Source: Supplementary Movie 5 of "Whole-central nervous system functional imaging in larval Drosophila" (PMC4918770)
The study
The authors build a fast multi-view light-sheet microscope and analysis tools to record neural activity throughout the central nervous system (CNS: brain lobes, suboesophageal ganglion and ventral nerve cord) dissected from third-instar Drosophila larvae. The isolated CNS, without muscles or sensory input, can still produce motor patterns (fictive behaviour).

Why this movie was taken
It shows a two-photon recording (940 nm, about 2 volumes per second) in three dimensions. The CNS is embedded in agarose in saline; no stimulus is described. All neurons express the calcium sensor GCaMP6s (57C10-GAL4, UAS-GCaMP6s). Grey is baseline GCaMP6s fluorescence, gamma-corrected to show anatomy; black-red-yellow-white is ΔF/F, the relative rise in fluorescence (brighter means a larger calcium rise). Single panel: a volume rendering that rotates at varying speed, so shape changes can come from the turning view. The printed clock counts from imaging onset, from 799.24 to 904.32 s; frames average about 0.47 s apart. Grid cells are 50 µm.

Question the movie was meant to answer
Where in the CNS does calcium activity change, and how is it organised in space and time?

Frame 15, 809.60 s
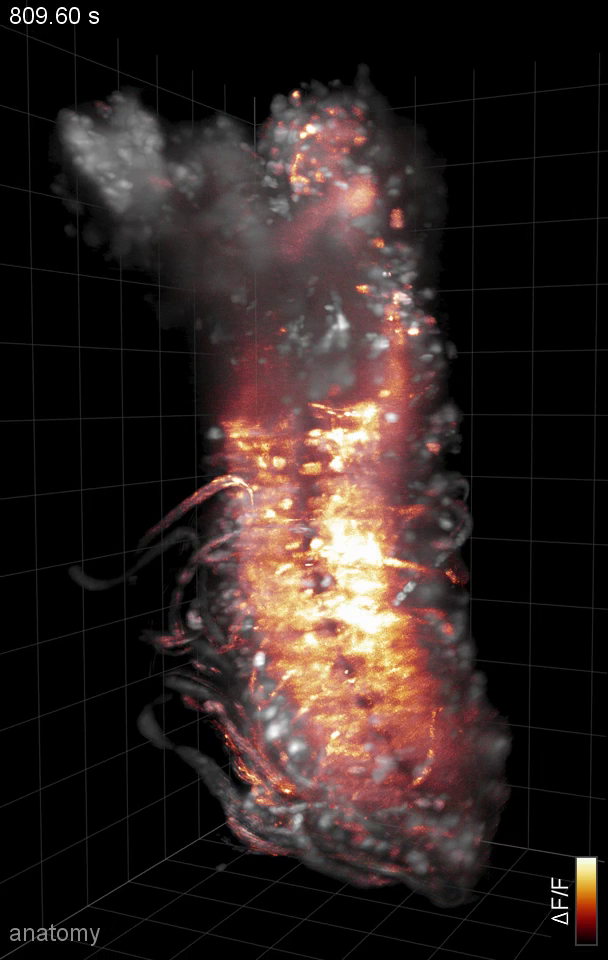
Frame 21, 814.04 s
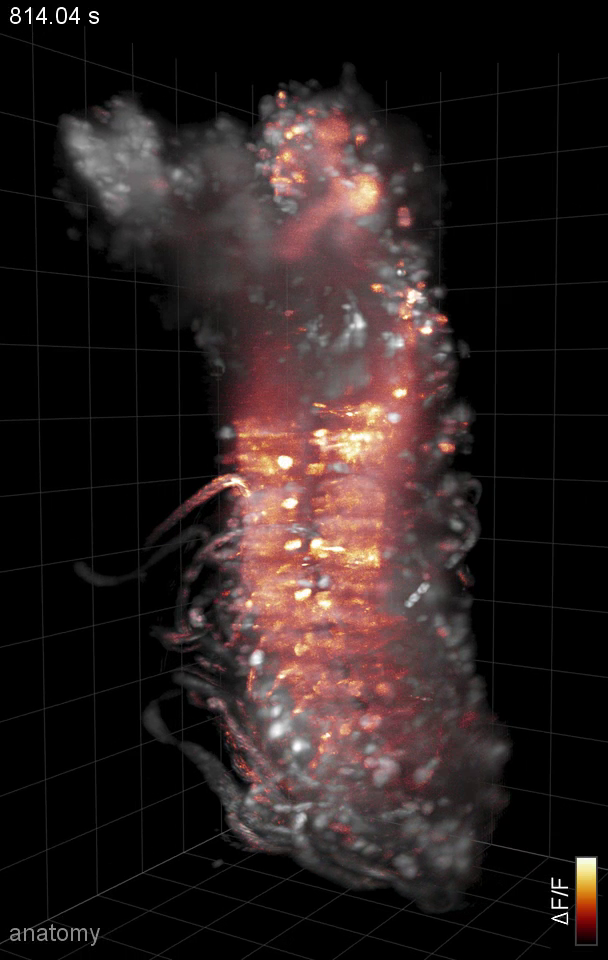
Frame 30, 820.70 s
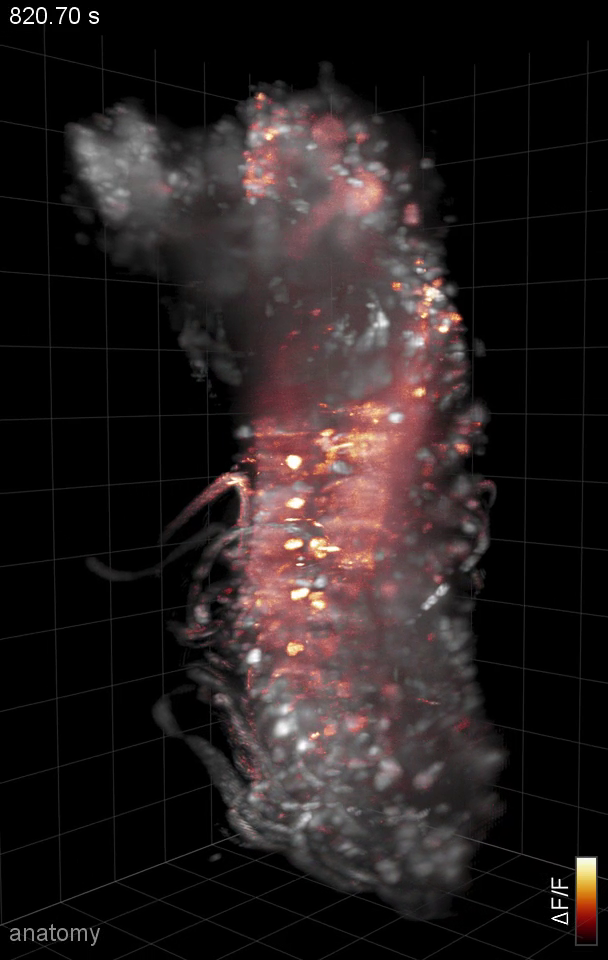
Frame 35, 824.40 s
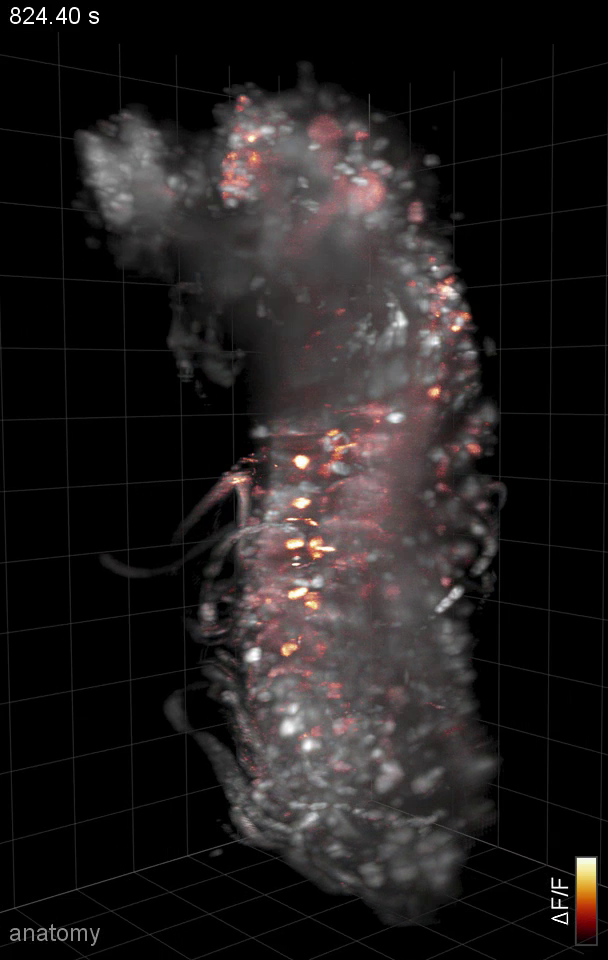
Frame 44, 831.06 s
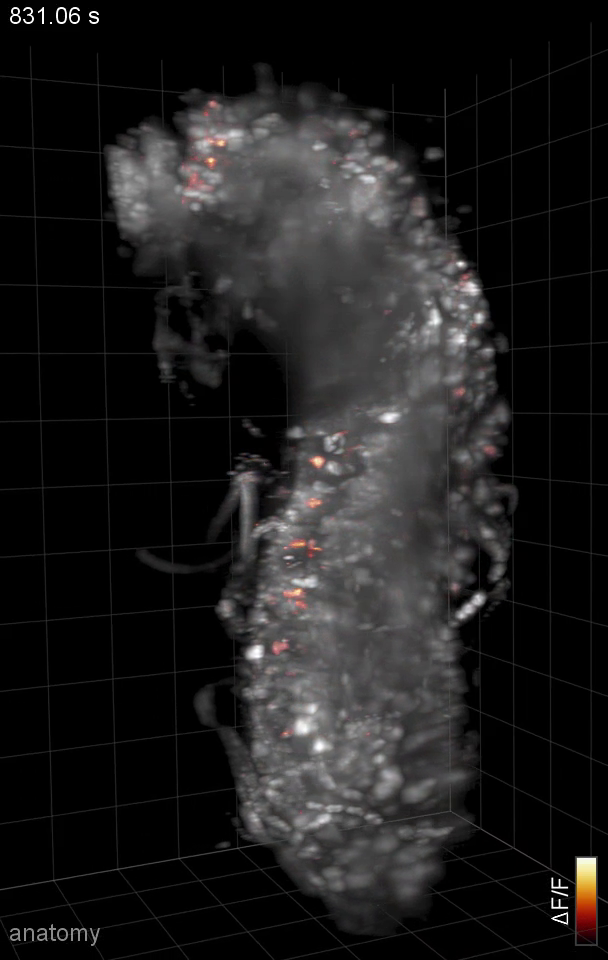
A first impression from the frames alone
One hemisegment acts as a pivot: the forward wave peaks there and the backward wave starts there. Seen: at 809.6 s the headward wave is brightest at this hemisegment and a lateral process leaves it lit. Beyond it, the wave reaches the front only as a small joint step. At 817.7 s a weak rise holds at about the same level. From 876.9 s it brightens again, and at 881.4 s it saturates within one sampled step, with an outgoing process lit, and the tailward wave follows. The shared landmark is the third midline cell body. Established: in intact larvae, forward and backward waves usually run between the ends of the body. Inference: a single hyperexcitable or disinhibited hemisegment may sit where forward waves stall and backward waves nucleate. This is more specific than a general left-right bias. Local damage, depth-dependent brightness or a low baseline in the ΔF/F ratio could also make one site look hot.

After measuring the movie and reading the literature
Hot "pivot" is the normal wave-start zone
A bright spot on one side of a fly larva's nerve cord that seemed to stop forward waves and start backward ones looks like the brighter half of a two-sided zone where backward waves normally emerge, and the one forward wave passed through it.

Two limits come first. Nothing here can silence the site, so cause is untested, and the movie of this specimen holds only one full forward wave.

The isolated larval nerve cord makes tail-to-head (fictive forward) and head-to-tail (fictive backward) waves. The first reader saw one hot half-segment shared by a forward wave at 809.6 s and a backward wave at 881.4 s, and proposed a pivot. Movie 5 rotates, so I measured Movie 4, the same specimen on the same clock from a fixed view.

The shared site is real. The two hotspots lie about 12 µm apart, less than one segment. In 12 of 13 backward waves the right side's ΔF/F maximum falls there.

The pivot reading does not hold. The single forward wave crosses the site and lights the front of the cord within the same 1.5 s sample. In ΔF/F, left and right backward starts do not differ: left further back in 6, right in 5, equal in 2 of 13. Just behind the site the left side, not the hot right side, leads in 10 of 13 waves. The right-hand excess covers several segments. Tail bursts at 432, 438 and 873 s end without reaching the site.

Some results count against me. In raw fluorescence change the left starts about one segment further back than the right, in 9 of 13 waves (p=0.08, and p=0.01-0.09 across thresholds). Only 9 of 13 ΔF/F pairs agree within a segment. At the site itself my timing test recovered only 0.30 s of an injected 0.75 s, so a short right-hand lead there remains possible.

In a second specimen, backward waves start at one level in 11 of 14 (left) and 12 of 14 (right), and all 11 forward waves pass it. That favours a normal zone over a chance lesion, though two specimens are few.

The authors plot this for the same specimen. Supplementary Fig. 7 averages 26 backward waves: A3 is hottest at wave start, and A1-A2 are tonic and dip. Figs 3, 4, 5 and 7 show A1 first in backward and last in forward waves in other specimens. Later work describes A1-A2 as a zone where one-sided activity resolves into backward waves; earlier work saw asymmetric anterior activity with them.

What is left is a one-sided brightness of unknown cause, partly a lower baseline. The caption calls both sequences backward, but the first contains a forward wave.

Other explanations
1. Single hyperexcitable or disinhibited hemisegment: 0.07. For: right ΔF/F peak at rows 632-647 in 12/13 waves; raw ΔF right start further forward in 9/13. Against: paired ΔF/F starts equal, left leads behind the site in 10/13, bias spans several segments, the one forward wave is not stopped.
2. Low baseline or projection makes the local ΔF/F peak: a contributor, 0.3. For: right baseline below left at most site rows; raw ΔF right maximum lies at rows 482 or 587 in 12/13. Against: baseline there is no lower than in right rows further back, and raw F visibly rises.
3. False match from the turning view: rejected by the fixed view.
4. Local damage: under 0.05; not tested.
5. Waves start or stop elsewhere: 4 further events (432.5, 438.5, 748.5, 873 s) include at least 3 tail bursts that never reached the site.

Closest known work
Nearest: PMC4918770 (opened; source). Same specimen, Supplementary Fig. 7. Same: start zone and anterior dip. Left as new: only the one-sided brightness, of unknown cause.
PMC12088524 (opened, passages): A1-A2 often acts as an integrating zone where head-sweep asymmetries resolve into symmetric backward waves; head sweeps overlap backward-wave initiation in A1 in 49.7% of 382 waves. Same arrangement, other preparations and driver.
PMC4637366 (opened, passages): backward waves normally start in thoracic segments; asymmetric thoracic and anterior abdominal activity accompanies them; they persist after removal of thorax and A1. Differs: GCaMP3 in motor neurons.
PMC9018013 (opened, passages): anterior asymmetric activity and posterior bursts (aborted waves).

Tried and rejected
Peak-time lags per row were unstable in front rows, so anterior-limit scores and event averages were used. Digit reading of the clock failed; 1.5 s spacing with detected jumps replaced it. Unstraightened rows exaggerate the left-right offset because the cord is tilted. Left-right lag at the site failed its injected-shift control (0.30 of 0.75 s), but passed better behind it (0.66-0.69 s at rows 700-880). Segment pitch was clear only on the midline, so segment names are approximate.

